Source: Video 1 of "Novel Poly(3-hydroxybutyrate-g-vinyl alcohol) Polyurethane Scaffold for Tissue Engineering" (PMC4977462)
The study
The authors make a porous polyurethane foam scaffold, called P1M3DH, from a grafted bacterial polyester, and test whether mammalian cells (mouse cerebellar astrocytes and the human cell line HEK293) can be grown on it.

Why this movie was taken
It is part of the test of the physiological activity of cells on the scaffold. HEK293 cells, kept about two days on the scaffold, were loaded with the calcium indicator Fluo-4AM (shown in grey, brighter when cytosolic calcium rises). They are filmed by confocal microscopy (488 nm excitation) before and after a high potassium solution (140 mM KCl, with 2 mM CaCl2) is added to change the membrane potential. The label "Calcium free" in the first frame refers to the starting solution; it is absent from the last frame. The text gives a 60 s basal recording, but the exact frame of the addition is not stated. Single panel, 200 frames, acquired at 1.5 Hz according to the methods; no clock is printed. The scale bar length is not given.

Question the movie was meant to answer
Does Fluo-4 fluorescence in the cells differ before and after high potassium is added, and if so, in which cells and how?

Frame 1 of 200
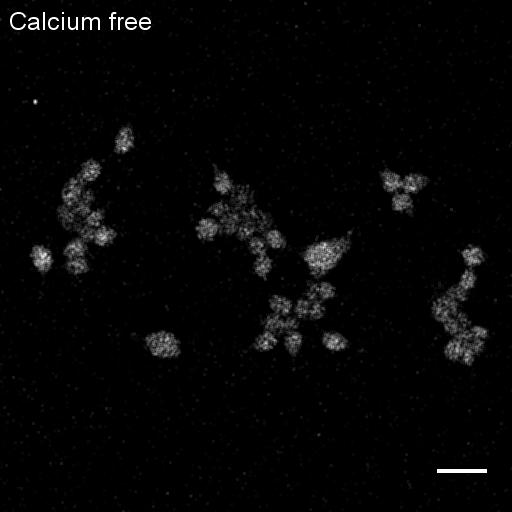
These HEK293 cells are at rest in calcium-free solution, holding cytosolic calcium low while pumps in the plasma membrane and endoplasmic reticulum remove whatever leaks in. Living cells normally keep free calcium near 100 nM, about ten-thousand-fold below the millimolar level outside, and potassium channels help set a negative membrane potential. The cells' own esterases cut Fluo-4AM into a dye that stays trapped inside, so the weak signal filling each cell body suggests working enzymes and intact membranes after two days on the scaffold, which is itself unlabelled here.

Most cells sit in chains and clumps, as this weakly adherent epithelial-like line often does, while a few are single. A larger tapered cell in the middle and several isolated cells are brighter than clustered neighbours; this could reflect more dye, thickness or focal position as easily as higher calcium, because Fluo-4 is not ratiometric.

Adding 140 mM KCl should collapse the potassium gradient and depolarise the cells, opening any voltage-gated calcium channels. HEK293 cells are known to have few of these, and the same solution restores 2 mM calcium, so a rise could also come through store-operated or other entry routes. This frame gives each cell's baseline.

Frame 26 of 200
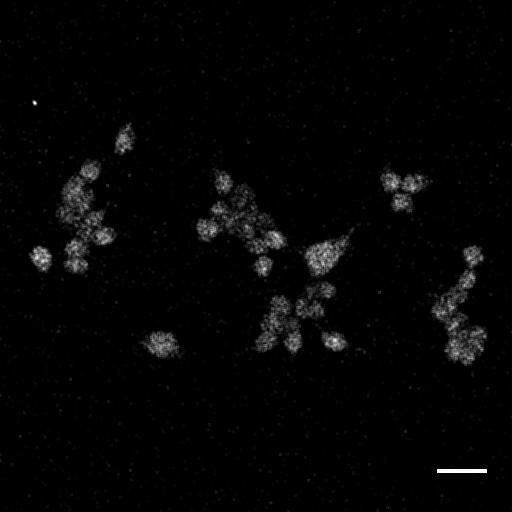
The cells hold their resting calcium steady over these first 17 seconds or so. Neither the isolated cells nor the clusters brighten or dim beyond the speckle between neighbouring frames, and no wave passes from cell to cell. Influx, leak from the endoplasmic reticulum and extrusion by the pumps therefore appear balanced, with no large spontaneous transients, though small ones could be lost in the noise of such a dim signal.

The larger tapered cell and several single cells stay brighter than the clustered cells, so this is a stable difference between cells rather than a passing calcium spike. Fluo-4 shows no obvious loss by leakage or bleaching, which fits intact membranes.

The "Calcium free" label has gone without any change in the cells, so its disappearance cannot date the addition of potassium. At 1.5 Hz the stated 60 s baseline would run to about frame 90, so this is probably still rest.

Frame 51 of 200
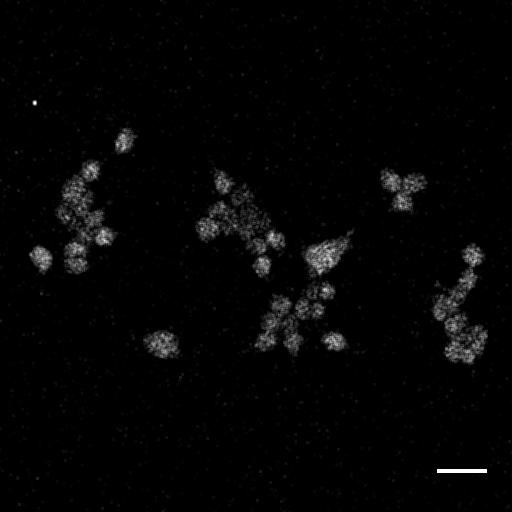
The cells remain at rest, about 33 seconds in. Neither single cells nor clusters show a sustained rise or fall in Fluo-4, and the larger tapered cell keeps its lead over its neighbours. The thin process on that cell and the grain inside each cell body vary only as much as they do between neighbouring frames, so they are not evidence of local calcium release or of movement.

The steadiness says something about the stores. If this is still calcium-free medium, calcium leaking from the endoplasmic reticulum must be pumped back or expelled without accumulating in the cytosol. Some could be lost from the cells this way, and in other work store depletion primes store-operated channels to admit calcium once it returns; Fluo-4 in the cytosol cannot show how full the stores are. Nothing here looks like a response to potassium, although a weak or absent response could not be told from continued baseline.

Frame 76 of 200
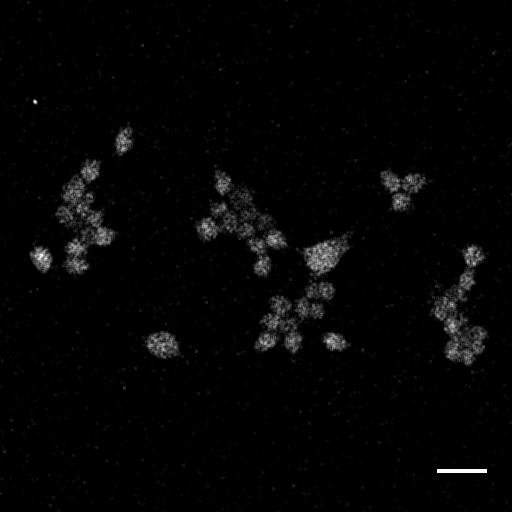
The cells are still holding cytosolic calcium at its resting level, now about 50 seconds in. Fluo-4 in single cells, in the clusters and in the larger tapered cell varies only as much as it does between neighbouring frames, and the ranking of brighter and dimmer cells is unchanged.

The longer record adds one thing: it makes large, slow calcium oscillations unlikely. In other work, HEK293 cells stimulated through receptors that generate IP3 release calcium from the endoplasmic reticulum in repeated spikes, often tens of seconds apart. None is visible here, so these cells are probably not being strongly stimulated in that way, although small or brief spikes could be missed.

The cells also keep their outlines and contacts, with no sign of swelling or detachment. By the stated 60 s baseline, potassium has probably not yet been added, so this stretch serves as the reference for any later rise.

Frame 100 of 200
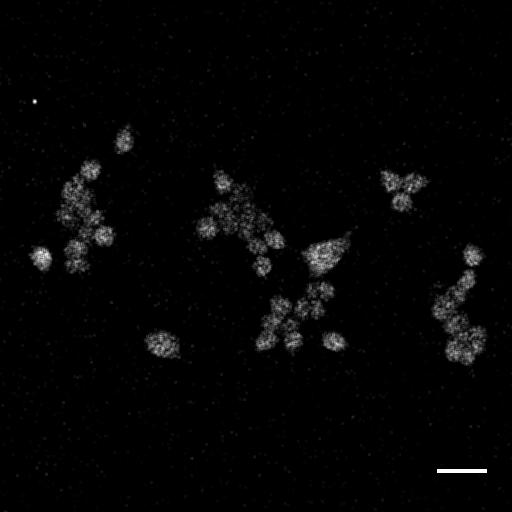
The cells still hold cytosolic calcium at rest, now about 66 seconds in. Fluo-4 in the tapered cell, the single cells and the clusters stays within its usual flicker, the average over all cells is within about 1% of where it began, and no group of cells brightens before another.

This stretch spans the nominal end of the 60 s baseline, near frame 90, so the lack of change begins to be informative. If potassium had already reached the cells, depolarisation would follow within moments, and a cell rich in voltage-gated calcium channels would normally show a rise within seconds. Entry through store-operated channels, fed by the restored 2 mM calcium, usually builds over tens of seconds and might not show yet. The simplest reading is that the solution has not arrived. A true lack of response, which few voltage-gated channels could explain, remains possible, but six seconds past an approximate time point cannot decide it.

The steady level also shows that neither bleaching nor loss of dye had a visible effect over the whole minute.

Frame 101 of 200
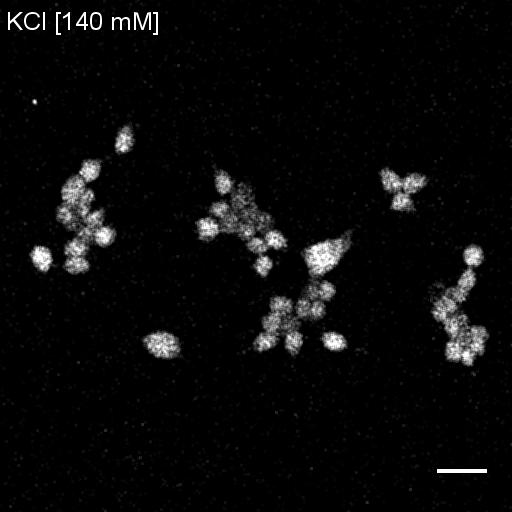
The HEK293 cells are all about twice as bright in Fluo-4, just as the 140 mM KCl label appears, which most simply means that cytosolic calcium has risen. Single cells, the three-cell group, the chains and the tapered cell rise 1.7- to 2.5-fold. The inner cells of the central cluster stay dim in absolute terms but also double, so they respond in proportion.

The whole step lies between two neighbouring frames, so recording was probably paused or cut here; neither the speed of the rise nor its order between cells can be read. The cell-free background also nearly doubles, so stronger excitation must be considered. The grain of the signal argues against a mere rescaling, outlines and sharpness barely change, and a fixed speck off the cells brightens much less than they do. Dye already outside the cells could explain the brighter medium if it bound the restored calcium.

Depolarisation may have opened the few voltage-gated calcium channels described in HEK293 cells (PMC5903699). But calcium returned with the potassium, and in store-depleted HEK293 cells restoring 2 mM calcium alone raises cytosolic calcium (PMC3002894), even though depolarisation weakens the drive for entry. Whether these stores were depleted is not shown.

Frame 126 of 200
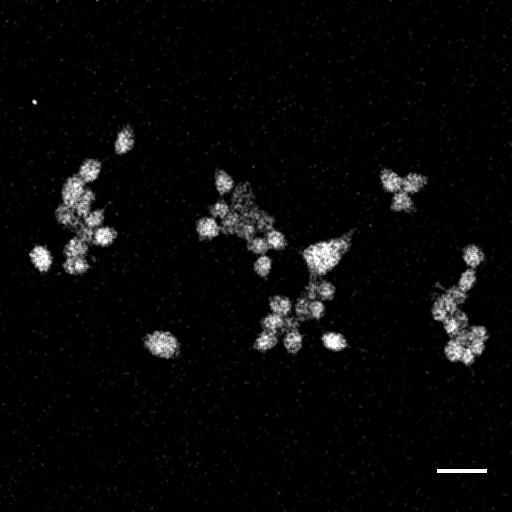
The HEK293 cells hold their calcium at the new, higher level for about 17 seconds of recording after the potassium label appeared. Fluo-4 in the single cells, the trio, the chains and the tapered cell neither climbs further nor falls back beyond flicker, and the inner cells of the central cluster stay dimmer.

A plateau implies that calcium entry now roughly matches removal by the pumps. In other work, a single release from internal stores tends to fade over tens of seconds, and many voltage-gated calcium channels inactivate under lasting depolarisation. Continued entry through store-operated or slowly inactivating channels therefore fits better, though 17 seconds is too short to exclude a slow decay. A change of focus or settings at the break would also give a flat step, so the plateau does not by itself prove calcium entry.

No cell oscillates, visibly swells or loses its dye, which suggests that membranes remain intact in high potassium.

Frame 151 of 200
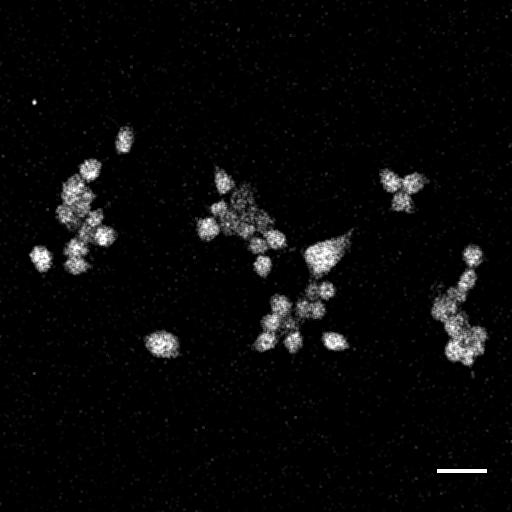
The HEK293 cells keep their raised calcium for a second stretch, now about 33 seconds of recording after the potassium label appeared. Average Fluo-4 is still within about 2% of its starting level, with at most the first hint of a fall in the later part of this stretch. The small bright cell beside the lower cluster varies, but without a steady trend, and the inner cells of the central cluster remain dimmer.

The longer plateau makes a single, rapidly cleared release from stores less likely, and continued entry from the restored 2 mM calcium more likely. Pumps in the plasma membrane would then be expelling calcium about as fast as it enters. Fluo-4 could hide a slow fall if it is near saturation, since it binds calcium with a dissociation constant of roughly 0.35 µM. The brightness differences between cells therefore still cannot be read as differences in calcium concentration.

No cell visibly swells, although prolonged high KCl can drive salt and water into cells.

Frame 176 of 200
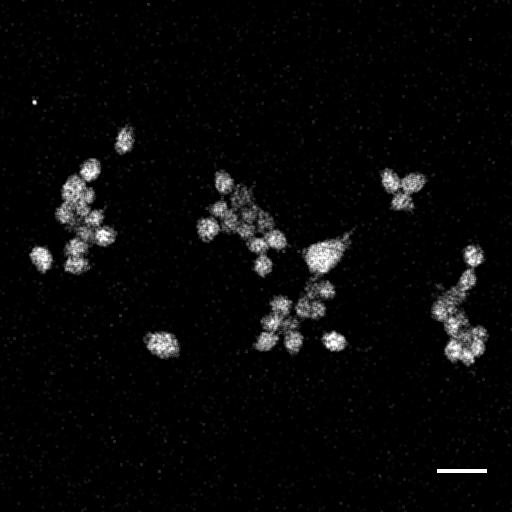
The HEK293 cells still hold most of their raised calcium, now about 50 seconds of recording after the potassium label appeared, but the Fluo-4 signal has begun a slow sag, to about 4% below its first level after the label. The tapered cell, the trio and several single cells slip a little, while the upper part of one chain rises slightly, so the cells are not all following one course. No cell starts to oscillate or drops out of the response.

The fall could mean that extrusion is slowly gaining on entry. In store-depleted HEK293 cells, calcium pumps in the plasma membrane can return cytosolic calcium toward rest even while entry continues (PMC11234650). Loss of dye or a slight change of focus could give the same few percent; the background brightens as the cells dim, which would fit dye leaving them. Bleaching is a weaker explanation, because the baseline showed none, unless excitation was stronger after the break.

A slow sag still argues against one brief release from stores. If the 140 mM KCl replaced most of the sodium, which the background does not say, any sodium–calcium exchanger would lose the gradient that drives calcium out, leaving removal mainly to the pumps.

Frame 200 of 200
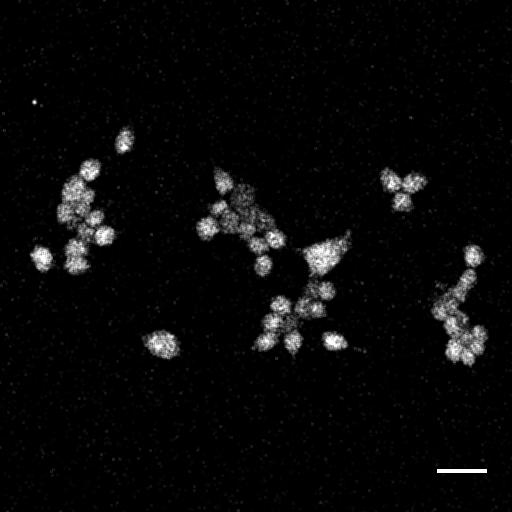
The HEK293 cells still hold most of their raised calcium at the end of the recording, about 66 seconds after the potassium label appeared. Average Fluo-4 has sagged by about 5% from its first level after the label, most in the trio and the tapered cell (7–8%), while one chain's lower end is level and part of another chain is slightly up. It remains nearly twice the baseline, and the inner cells of the central cluster remain dimmer. Thin extensions on the tapered cell and a lower-cluster cell flicker in single frames because they are faint, but they are lasting processes with no sign of growth or retraction.

For the movie's question, Fluo-4 is higher after high potassium in all the cells measured, as one step followed by a slowly sagging plateau without oscillations. Sustained entry of the restored 2 mM calcium, nearly balanced by pumps, is still the likeliest cause, but its channels are unidentified. The common two-fold step, shared by the background, leaves a change in excitation at the break as an open alternative. Recovery was not tested, because no return to low potassium is seen.

Dye retention and the shared rise support living cells with working calcium handling. They do not show that HEK293 cells became excitable, or that the scaffold shaped the response, which would need cells on an ordinary surface for comparison.

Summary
HEK293 cells keep cytosolic calcium low by balancing entry and leak from stores against removal by pumps. Fluo-4, trapped inside living cells, reports shifts in that balance. From 0 to about 66 s (frames 1–100), single cells, chains, clusters and the large tapered cell held a steady, dim baseline, within about 1% on average, without visible oscillations or waves.

At about 67 s (frame 101), when the 140 mM KCl label appears, all the cells measured were about twice as bright (1.7- to 2.5-fold). The whole change falls between two neighbouring frames, so the recording was probably paused or cut there and the speed of the rise is unknown. The higher level lasted to about 133 s (frame 200), without oscillation or swelling, but sagged by about 5%, mainly in the second half of that stretch.

High potassium should depolarise the cells, and the solution also supplied 2 mM calcium. Sustained entry, through store-operated channels or the few voltage-gated ones described in this line (PMC5903699), nearly balanced by pumps, is the likeliest explanation, but the channels were not identified.

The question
Yes: Fluo-4 fluorescence is higher after high potassium in all the cells measured, whether single, in the trio, in clusters or in chains. Frames 1 and 51 show the baseline, frame 101 the step, and frames 151 and 200 the plateau. The tapered cell is among the brightest throughout. Inner cells of the central cluster stay dimmest in absolute terms, yet they double like the rest.

The movie answers the before-and-after question clearly for brightness, but only partly for physiology. The onset is not seen, so kinetics and order between cells are lost. The cell-free background nearly doubles too, so stronger excitation at the break cannot be excluded, although the unchanged grain argues against a mere rescaling, sharpness hardly changes, and a fixed speck off the cells brightens much less than they do. Calcium returned together with potassium, so the rise cannot be assigned to depolarisation. Recovery was not tested.

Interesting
First, inner cells of the central cluster stay dimmer than their neighbours before and after potassium, yet rise by the same factor. This favours less dye or a poorer focal position over a weaker calcium response. The difference is clear, its cause uncertain. Z-stacks with a ratiometric dye, then ionomycin to give each cell's maximum, would separate these.

Second, the raised signal persists for about 66 s with only a slow 5% sag. This may mean lasting entry through store-operated or slowly inactivating channels with pumps slowly gaining, as plasma membrane pumps do in store-depleted HEK293 cells (PMC11234650). The background brightens as most cells dim, so loss of dye or focus drift could also explain the sag, and dye saturation could hide a larger fall. I am moderately confident of the time course, less of its cause. Adding calcium and potassium separately, with store-operated or voltage-gated channel blockers, and then removing calcium would test it.

Third, one cell is larger, tapered and brighter than most from the start. It could be better spread on the scaffold, thicker, polyploid or simply more loaded. Its relative rise (about 1.85-fold) is ordinary. This is one cell, so confidence is low. Nuclear and membrane stains with scaffold imaging, across many cells, would show whether shape predicts the calcium response.

